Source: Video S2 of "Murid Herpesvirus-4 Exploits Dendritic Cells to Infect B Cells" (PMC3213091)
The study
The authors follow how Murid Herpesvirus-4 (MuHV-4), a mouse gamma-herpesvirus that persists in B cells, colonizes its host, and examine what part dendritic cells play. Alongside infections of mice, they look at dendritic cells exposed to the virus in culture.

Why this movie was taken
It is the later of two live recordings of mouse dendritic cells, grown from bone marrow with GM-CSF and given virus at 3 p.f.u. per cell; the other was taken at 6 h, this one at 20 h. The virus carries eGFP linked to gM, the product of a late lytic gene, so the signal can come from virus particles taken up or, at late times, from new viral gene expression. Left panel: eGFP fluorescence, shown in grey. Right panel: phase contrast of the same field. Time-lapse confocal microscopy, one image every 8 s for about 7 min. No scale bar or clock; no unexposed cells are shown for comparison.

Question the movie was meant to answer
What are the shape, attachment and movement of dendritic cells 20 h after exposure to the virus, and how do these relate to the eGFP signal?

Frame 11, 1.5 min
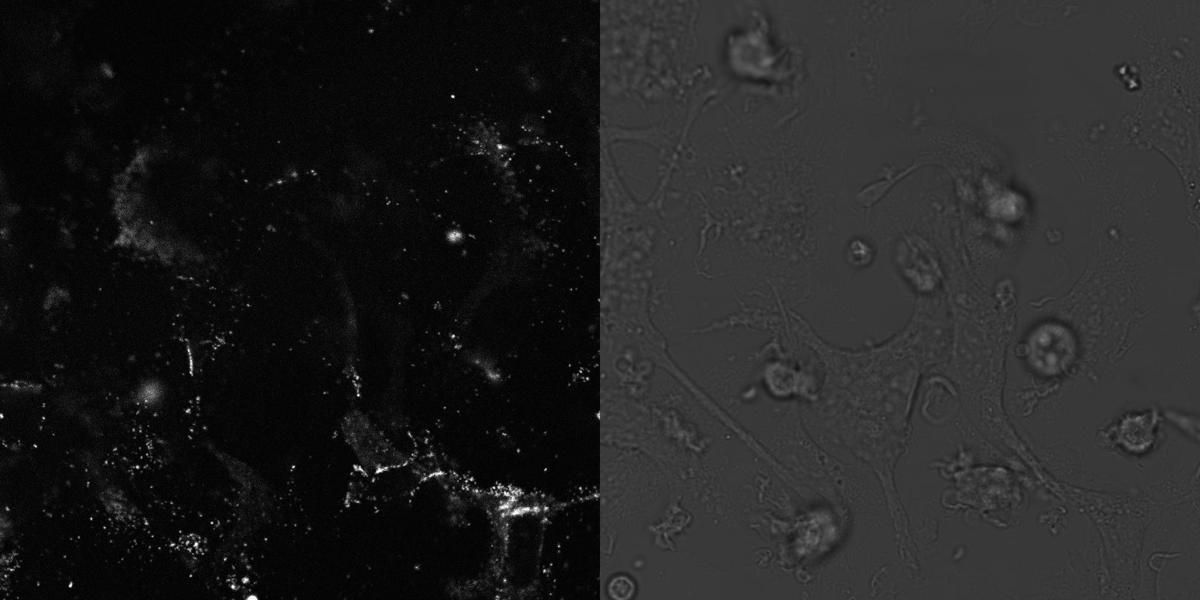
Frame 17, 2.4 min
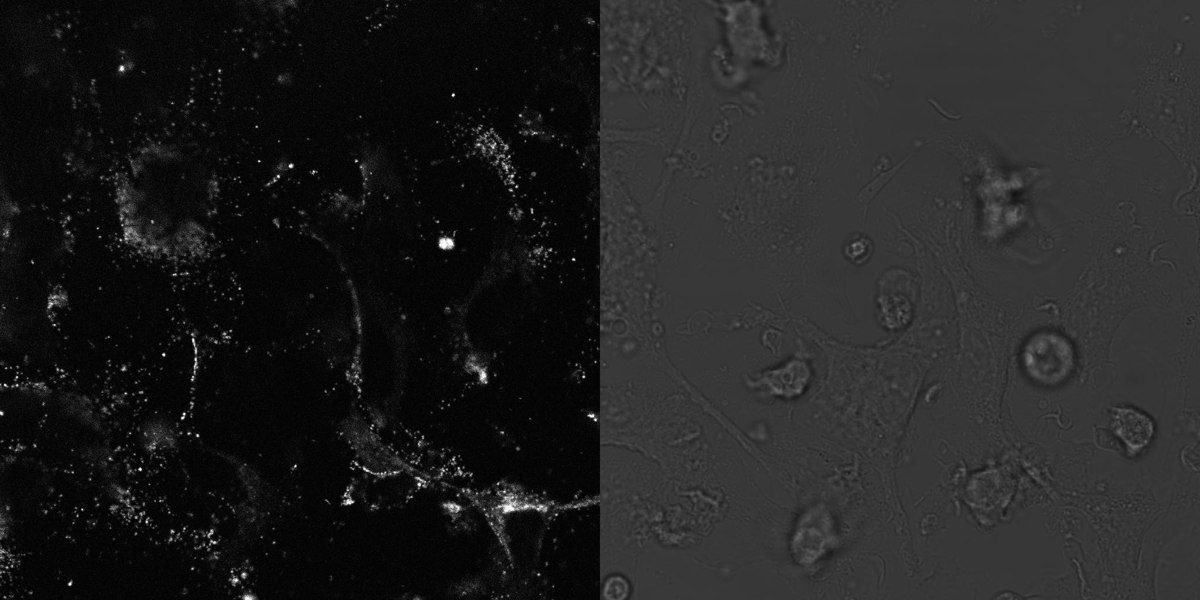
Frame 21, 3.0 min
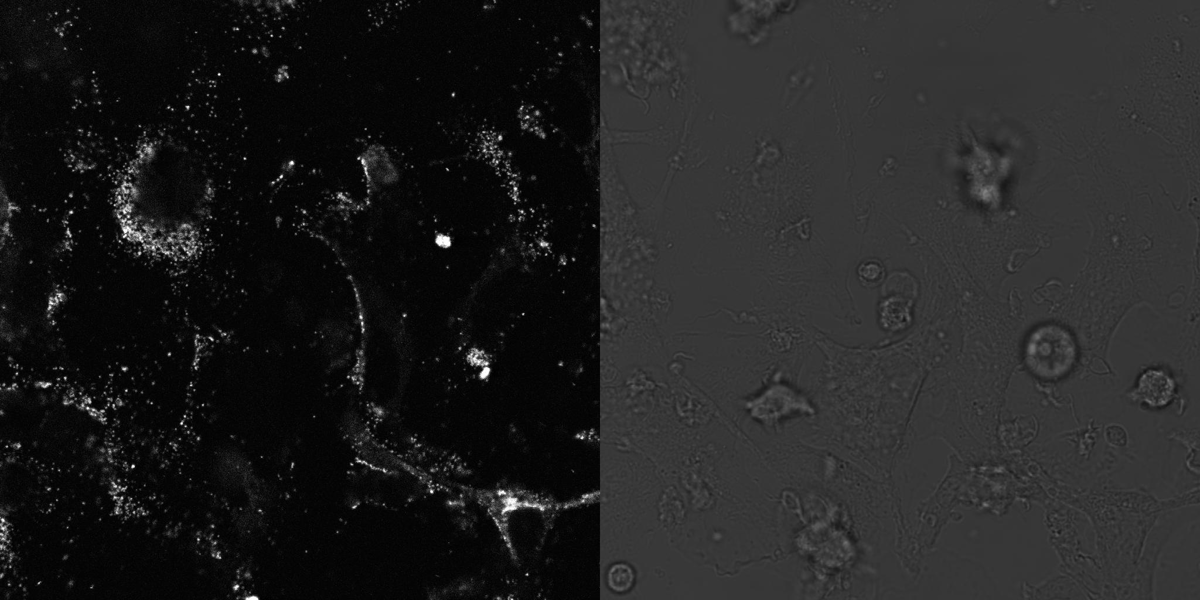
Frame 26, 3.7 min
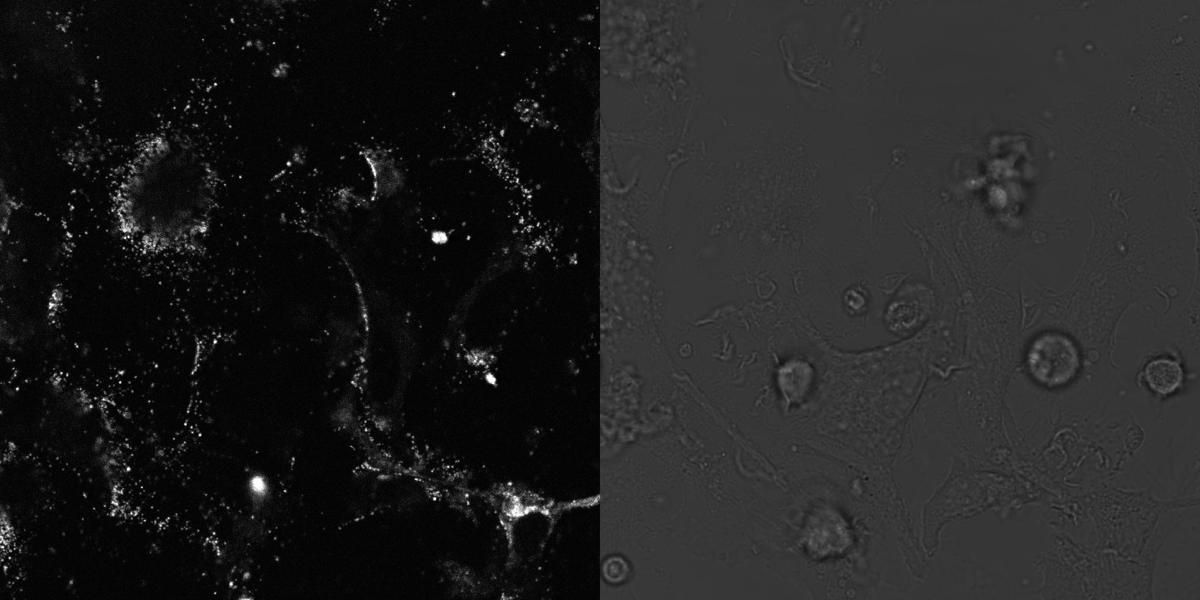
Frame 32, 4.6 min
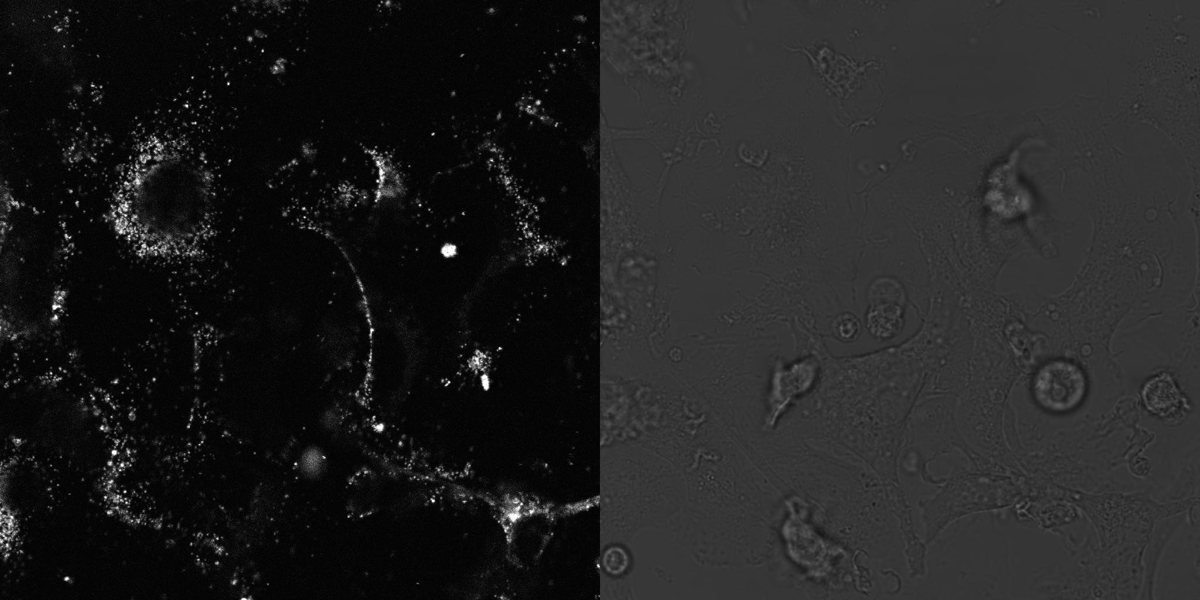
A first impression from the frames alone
A loose cell converts to a flat, gM-edged sheet in about a minute and stays flat. Frames: the cell is rounded and refractile until 2.4 min, throws out folds at 2.5 min, is a low granular sheet by 3.0 min, and has a smooth concave gM-dotted edge by 3.7 min. Other loose cells stay refractile in the same frames. It therefore links the two shape classes directly and shows that gM at the base was present before the flattening. Inference: adhesion may have been triggered by contact with the neighbouring spread cells, by surface-bound virus or by ordinary maturation.

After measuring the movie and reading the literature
One anchored dendritic cell flattens within a minute
Twenty hours after virus was added, one of five rounded dendritic cells followed, a cell already anchored beside its neighbours, lost its height and became a low sheet in about 40 to 65 seconds and did not round up again in the remaining three minutes or so; what set this off cannot be told.

Does a rounded dendritic cell turn into a flat one before our eyes? In Video S2 one of five followed cells appears to. Nothing in these files can test why, and no depth or nuclear label proves that one cell is involved throughout.

For 2.4 minutes the cell has a tall, bright body with a dark halo and throws out folds. Between frames 18 and 23, about 40 seconds, its strongly textured area falls from 6300 to 3386 pixels and its halo from 875 to 332; by frame 26 they are 2516 and 239. Of the four other rounded cells, three keep their halos and one blebs and fades. Focus drifts, but the cell is tall at frame 1 and flat at frame 23 with similar fluorescence sharpness, so focus is not the cause.

The stated refutation, a loose cell floating off a spread cell, is not seen. Contrast decays in place, the body becomes a wedge and then a sheet, and no tall body leaves. The lower-left gM edge advances in the same frames. Against this, gM edges elsewhere barely move, as they would if a sheet already lay beneath. I put the single-cell reading at about 75 percent.

Several points of the first reading need narrowing. The cell was not loose: it moved about ten pixels while a loose cell moved about fifty, and it touched its neighbour from the start. The flat state is not quiet: folds return, and at frame 39 texture is back at the low end of the rounded range. Ownership of the gM is uncertain: the rim signal stands out at frame 18 but not clearly at frame 17, another rounded cell can match it, and the upper arc may be the neighbour's. A local gM brightening at frames 16-17 comes just before flattening, but focus recovers then too.

The cause is therefore untested. Ordinary ruffle cycles contribute at least in kind: a ruffle field on another spread cell rises and collapses in the same period. Video S1 showed no matching event, by visual review only.

The source paper reports flattening by 6 hours and continued movement at 20 hours, with fixed examples in Figure 7. The nearest earlier work found that infected immature dendritic cells selectively become adherent. Cell spreading over minutes is well described elsewhere. What remains is the time course of a single event, in which anchorage preceded flattening. Many tracked cells, an adhesion marker and unexposed controls would be needed before it means more.

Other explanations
(a) A tall cell sat on a spread gM-positive cell and slid away over the neighbour, about 14%. For: gM edges at x=375-400 hardly move; ruffled material lies to the upper right in frames 20-28. Against: no tall body is seen departing, contrast decays stepwise in place, and the left edge moves at the same time. (b) Only dorsal ruffles collapsed on an already spread cell, about 8% as the whole explanation, though it probably contributes. For: a ruffle field on another spread cell near x 72, y 528 rises and collapses by frames 21-23, and ruffles return on the target. Against: the target had a solid body with a dark halo for over 2 min. (c) Focus shift, under 2%: the target differs between frames 1 and 23 at similar sharpness. (d) Lysis, under 2%: the round cell near x 450, y 360 becomes a pale swollen disc, unlike the target's structured ruffling sheet. (e) Virus or gM as trigger: untestable. A local gM brightening at frames 16-17 precedes flattening but coincides with focus recovery.

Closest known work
NEAREST: PMC2002512 (opened, passages): same virus, gM-eGFP and GM-CSF marrow DCs; lytically and latently infected immature DCs all became adherent to plastic while mature uninfected DCs stayed non-adherent. Same: infected DCs change from non-adherent to adherent. Different: an end state in fixed or counted populations, in the passages read. 
PMC3213091 (opened): same material, population flattening plus continued dynamics. PMC2262946 (opened, passages): infected BHK-21 cells, 7-10 s time-lapse, motile membrane and gM dots on fronds; not rounded-to-flat. PMC6310885 (opened, passages): freshly plated fibroblasts and cancer cells, fast spreading phase 5-20 min; slower and uninfected. PMC3211875 (opened, passages): immature marrow DCs round, LPS-matured ones larger and flatter; static. PMC5399032 (opened, passages): HCMV raises adhesion of mature DCs; no live flattening in what I read. PMC10779027 (search only).
LEFT AS NEW: only the time course of one event, about 40-65 s, in a cell already anchored.

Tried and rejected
Focus shift; lateral drift; departure of a tall body; automatic scan for repeats (dominated by moving cells and missed the known target); second case near x 72, y 528 (ruffles on an already spread cell); flattening in Video S1 (moving cells); gM ring as proof of ownership (mixed, so not relied on). My first statement that gM does not change before flattening was too strong: a check shows a local rise at frames 16-17 that focus recovery confounds.

